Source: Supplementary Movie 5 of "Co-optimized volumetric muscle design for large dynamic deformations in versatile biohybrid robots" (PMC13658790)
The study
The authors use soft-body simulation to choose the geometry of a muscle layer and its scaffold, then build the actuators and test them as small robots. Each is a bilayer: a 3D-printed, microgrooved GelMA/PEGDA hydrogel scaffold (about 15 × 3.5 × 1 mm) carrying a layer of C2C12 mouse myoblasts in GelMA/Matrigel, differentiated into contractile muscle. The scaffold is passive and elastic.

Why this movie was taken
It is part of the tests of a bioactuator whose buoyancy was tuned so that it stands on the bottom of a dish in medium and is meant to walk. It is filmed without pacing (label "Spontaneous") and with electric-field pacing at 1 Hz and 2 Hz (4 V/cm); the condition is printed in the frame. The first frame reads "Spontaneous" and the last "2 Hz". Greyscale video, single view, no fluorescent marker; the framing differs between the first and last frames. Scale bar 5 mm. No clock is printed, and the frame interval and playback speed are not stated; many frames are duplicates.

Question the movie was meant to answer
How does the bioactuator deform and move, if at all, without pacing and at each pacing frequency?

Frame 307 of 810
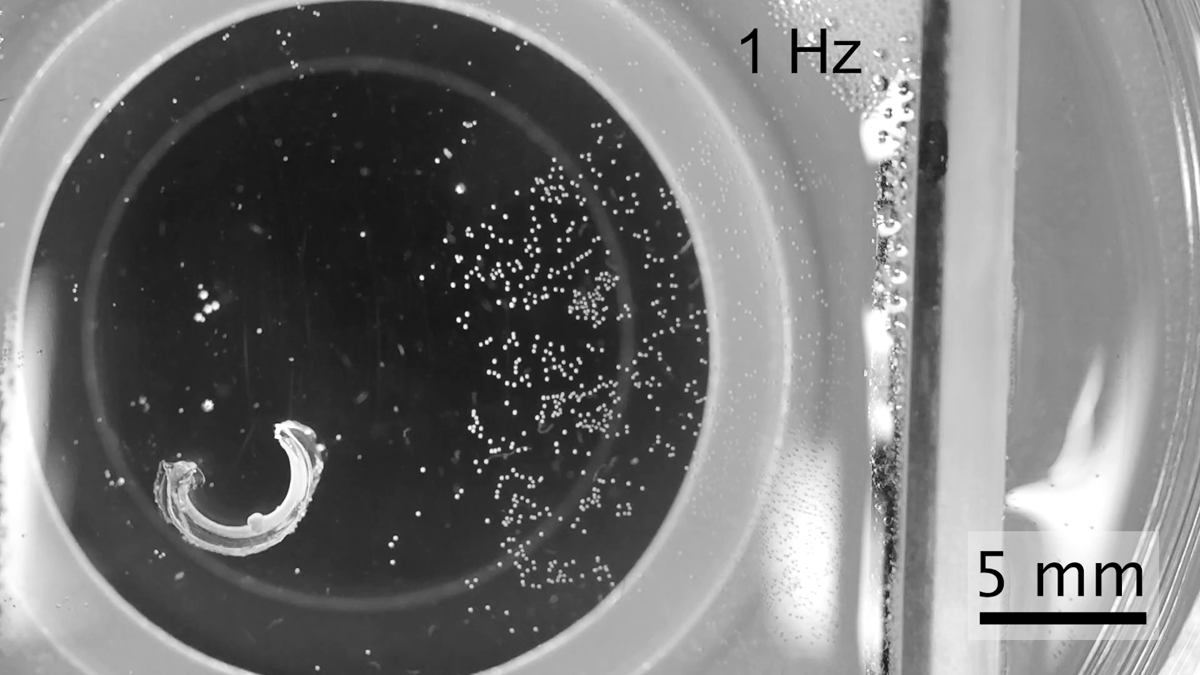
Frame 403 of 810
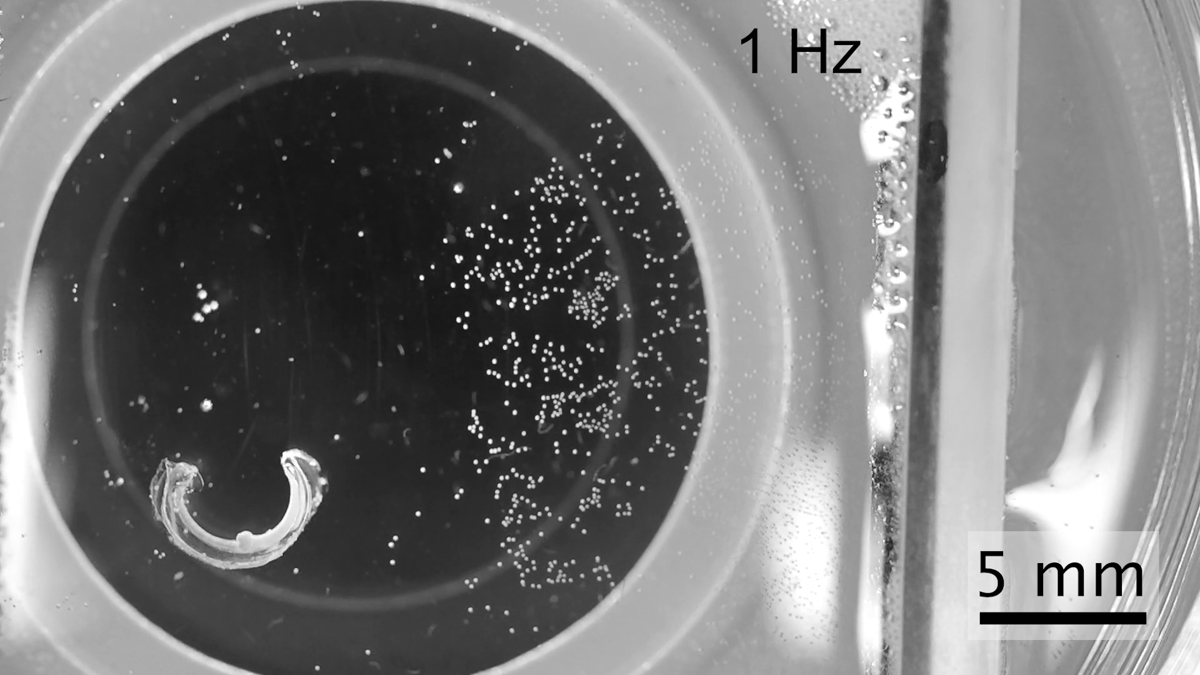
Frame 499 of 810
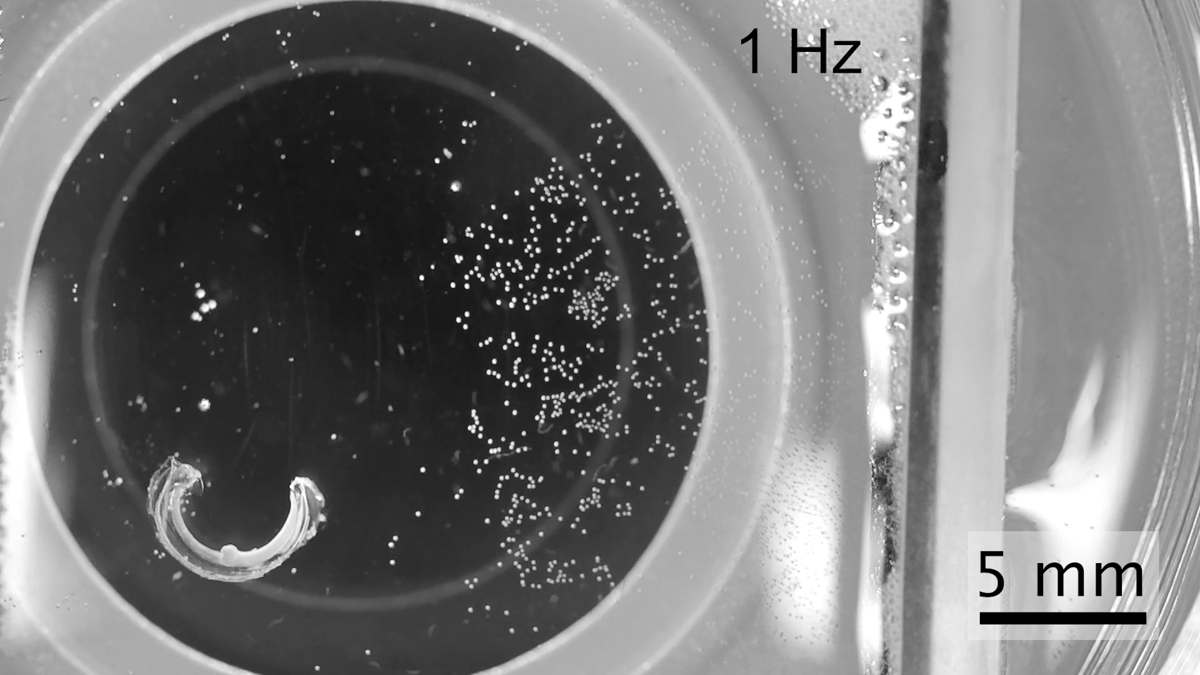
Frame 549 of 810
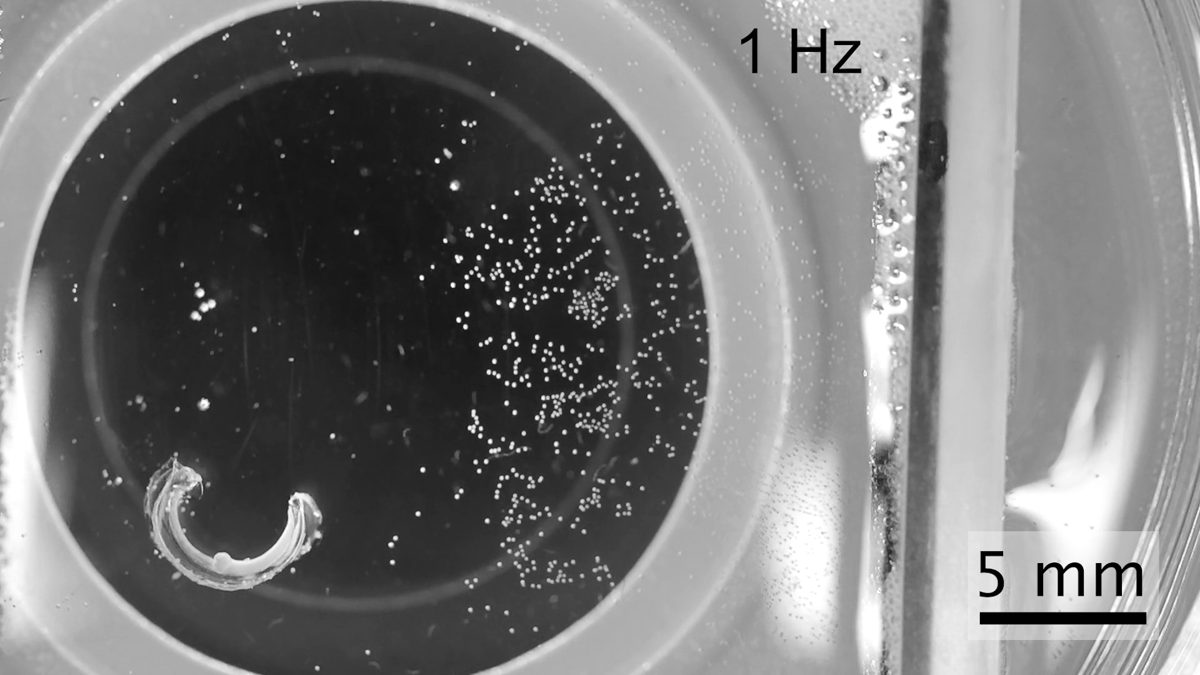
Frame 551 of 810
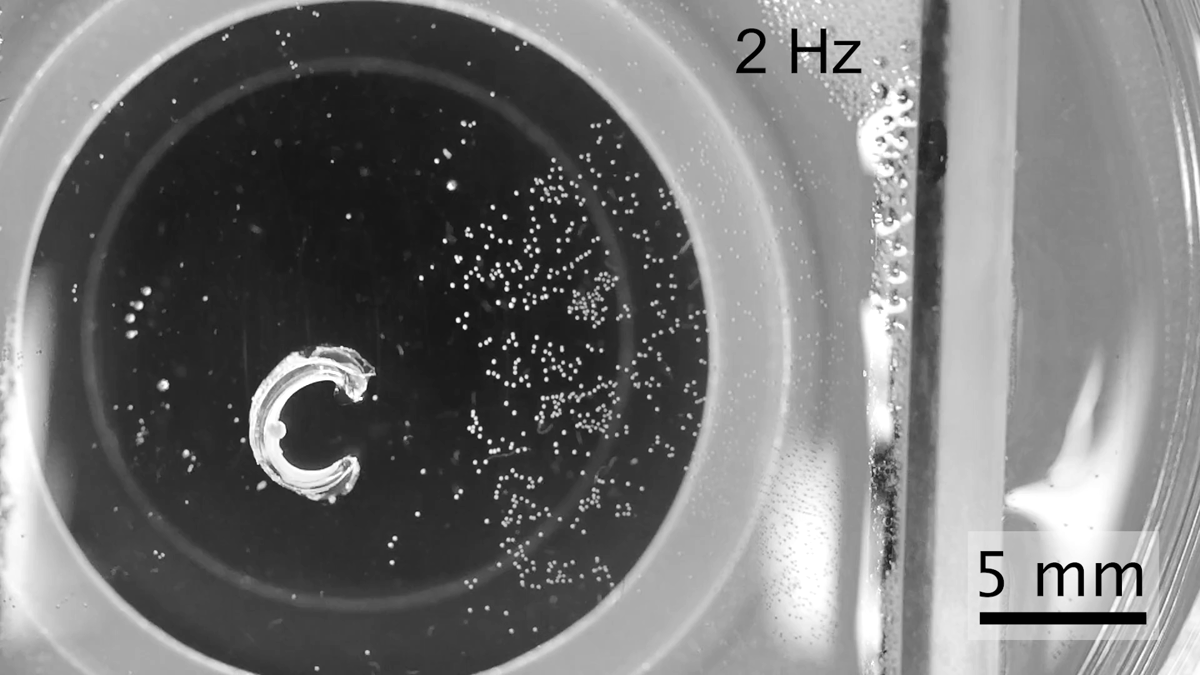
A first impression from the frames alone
The muscle's own rhythm disappears under 2 Hz pacing although the pulses are spaced wider than its natural interval. Seen: twitches come every ~7.2 frames unpaced. At 1 Hz, about two extra twitches fall between the pulse-locked ones, each ~9 frames after the last. At 2 Hz there is exactly one per 12.5 frames, about 21 in a row with no extras. If each pulse only reset a pacemaker that fires ~9 frames later, an extra twitch should fit before nearly every 2 Hz pulse. Its absence implies that the intrinsic interval lengthened beyond 12.5 frames, so the muscle carries some memory of pacing. Classical overdrive suppression, known mainly from cardiac pacemakers, usually needs pacing faster than the intrinsic rate, so suppression by slower pacing of skeletal myotubes would be unusual. Inferred candidates: sodium loading and pump current, store calcium depletion, slow sodium-channel inactivation, cumulative electrolysis or pH change, or simple rundown between clips.

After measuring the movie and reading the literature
Muscle robot's own beat absent under 2-Hz pacing
In one lab-grown muscle strip that twitches about 3.5 times a second on its own, two of its own twitches follow every pulse at one pulse per second but none appear at two pulses per second, although there should be time for one, so its rhythm had slowed or stopped by then; whether pacing or merely elapsed time did this was not tested.

First, what is missing. Calling this a memory of pacing needs an unpaced recording directly after 2 Hz, randomised order and a second strip. None exists in the files, so cause and reversibility are untested. All counts below are from one strip and one clip per condition.

Unpaced, the strip beats every 7.19 frames without slowing during the clip. The paper gives about 3.47 Hz, so the movie runs at about 25 frames per second.

At 1 Hz, one beat in three is held by the pulse: about 24.9 frames apart in the movie, and at one phase to within 13 ms in the paper's finer trace. Two extra beats follow the pulse in 9 of 9 complete cycles, the first 0.354 s after the pulse-locked beat and the second 0.353 s later, against 0.288 s unpaced. Two of the late extras are unusually large and may be fused doublets, which spoils the evenness somewhat.

At 2 Hz there is one beat per 12.45 frames and an extra in 0 of 19 intervals. The period is half that at 1 Hz, so playback speed is unchanged. Four intervals have a baseline excursion above 0.5 pixel; the two largest are pulse beats split over two samples. The paper's trace also shows no extras. The observation is confirmed, and a pacemaker of fixed interval merely reset by each pulse is excluded. That the interval lengthened is an inference; why is open.

Bubbles in the dish act as a rough clock. The 1 Hz and 2 Hz clips share nearly all bubbles, and the unpaced clip is nearer to 1 Hz. The likely order is unpaced, 1, 2 Hz, in which elapsed time and pacing rate cannot be separated. The gripper movie, attributed to the same bioactuator, shows three intervals of about 10.2 frames after the stimulus is off, so the rhythm differs between recordings and can follow strong stimulation; its date is unknown.

Against an overdrive reading: total beating fell from 3.5 to 3 to 2 per second, so loading by extra beats predicts the opposite. Against simple rundown: neither the unpaced nor the 1 Hz clip slows internally. Pulse width (1% duty), posture and position also differed between clips. The two-legged robot locks to 2 Hz, but its legs are slower than that unpaced: ordinary capture.

Fig. S15 of the source already plots the absence of extras at 2 Hz. Among papers opened, the nearest mechanism is activity-dependent pump current in electric fish cells. What is left as new is the interval argument only: a lead, scored low.

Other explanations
(1) Drift, rundown or history between clips: about 55%, including cumulative electrolysis. For: clip order probably unpaced-1-2. Against: no slowing within the unpaced clip (7.22 then 7.18 frames) nor monotonic lengthening within the 1 Hz clip (0.341 s first, 0.331 mid, 0.395 last). (2) Rate-dependent reversible slowing: about 25%. For: graded 0.288, 0.353, over 0.5 s; SM8 shows a slowed but present rhythm. Against: total beat rate fell (3.5, 3.0, 2.0 Hz), so sodium loading or calcium depletion by more beats predicts the opposite; a pulse-specific effect would be needed. (3) Rate-specific electrolysis: weak, because 1% duty cycle implies 10 ms pulses at 1 Hz and 5 ms at 2 Hz, equal average drive (inference). Bubbles already present in the unpaced clip suggest stimulation preceded the 3.47 Hz rhythm. (4) Different pulse width resetting the rhythm differently, or different posture and position in the dish in the three clips: untested, part of the remaining 20%. (5) Artefact (speed change, missed twitches): under 2%; 24.9 and 12.45 frames are in the exact ratio 2:1 and Fig. S15E agrees. (6) Ordinary 1:1 capture once the own rhythm is slower than 2 Hz: the consequence of any of the above; it is what SM11 shows.

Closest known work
PMC13658790 (source, opened): same data, same absence plotted; left over is only the interval argument and the question of memory. PMC12674616 (opened passages): nearest mechanism among papers opened; models electrogenic pump current shifting or silencing firing with activity in weakly electric fish electrocytes. Differs: model, other cell type, effect grows with more activity, while total beating fell here. PMC5095645 (opened passages): spontaneous, partly synchronised action potentials in cultured rat myotubes; no test of pacing in the passages. PMC4332283 (abstract opening only): overdrive suppression in guinea pig ventricle after rapid pacing; cardiac and faster pacing. PMC3534077 and PMC10640616 (openings only): paced C2C12; nothing on suppression of own rhythm there. Six searches found none on slower-than-intrinsic suppression in skeletal myotubes; they cover titles and abstracts of open papers only.

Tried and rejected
End-to-end skeleton distance failed in the 1 Hz clip, so radius of gyration was used. Whole-frame motion in SM9, SM8, SM6 and SM3 (SM3 and SM6 from copies already in the sandbox) was too mixed to count own beats. SM3: quiet before stimulation (frames 49-66), so no own rhythm to suppress. SM11: unpaced left leg moves about every 17 frames and the right about every 17-18, both slower than the 12.5-frame pacing, so 1:1 capture is ordinary. Template tracking in SM8 unreliable before about frame 315, so the first seconds after the stimulus give no interval; the strip is held by an arm there. Playback-speed change rejected. Two large beats in Fig. S15D (8.59, 9.59 s) lie off the pulse phase: extras, perhaps fused doublets; if each is two own beats, those cycles contain a shorter interval and are not simple two-extra cycles, which goes against a uniform 0.35 s rhythm.

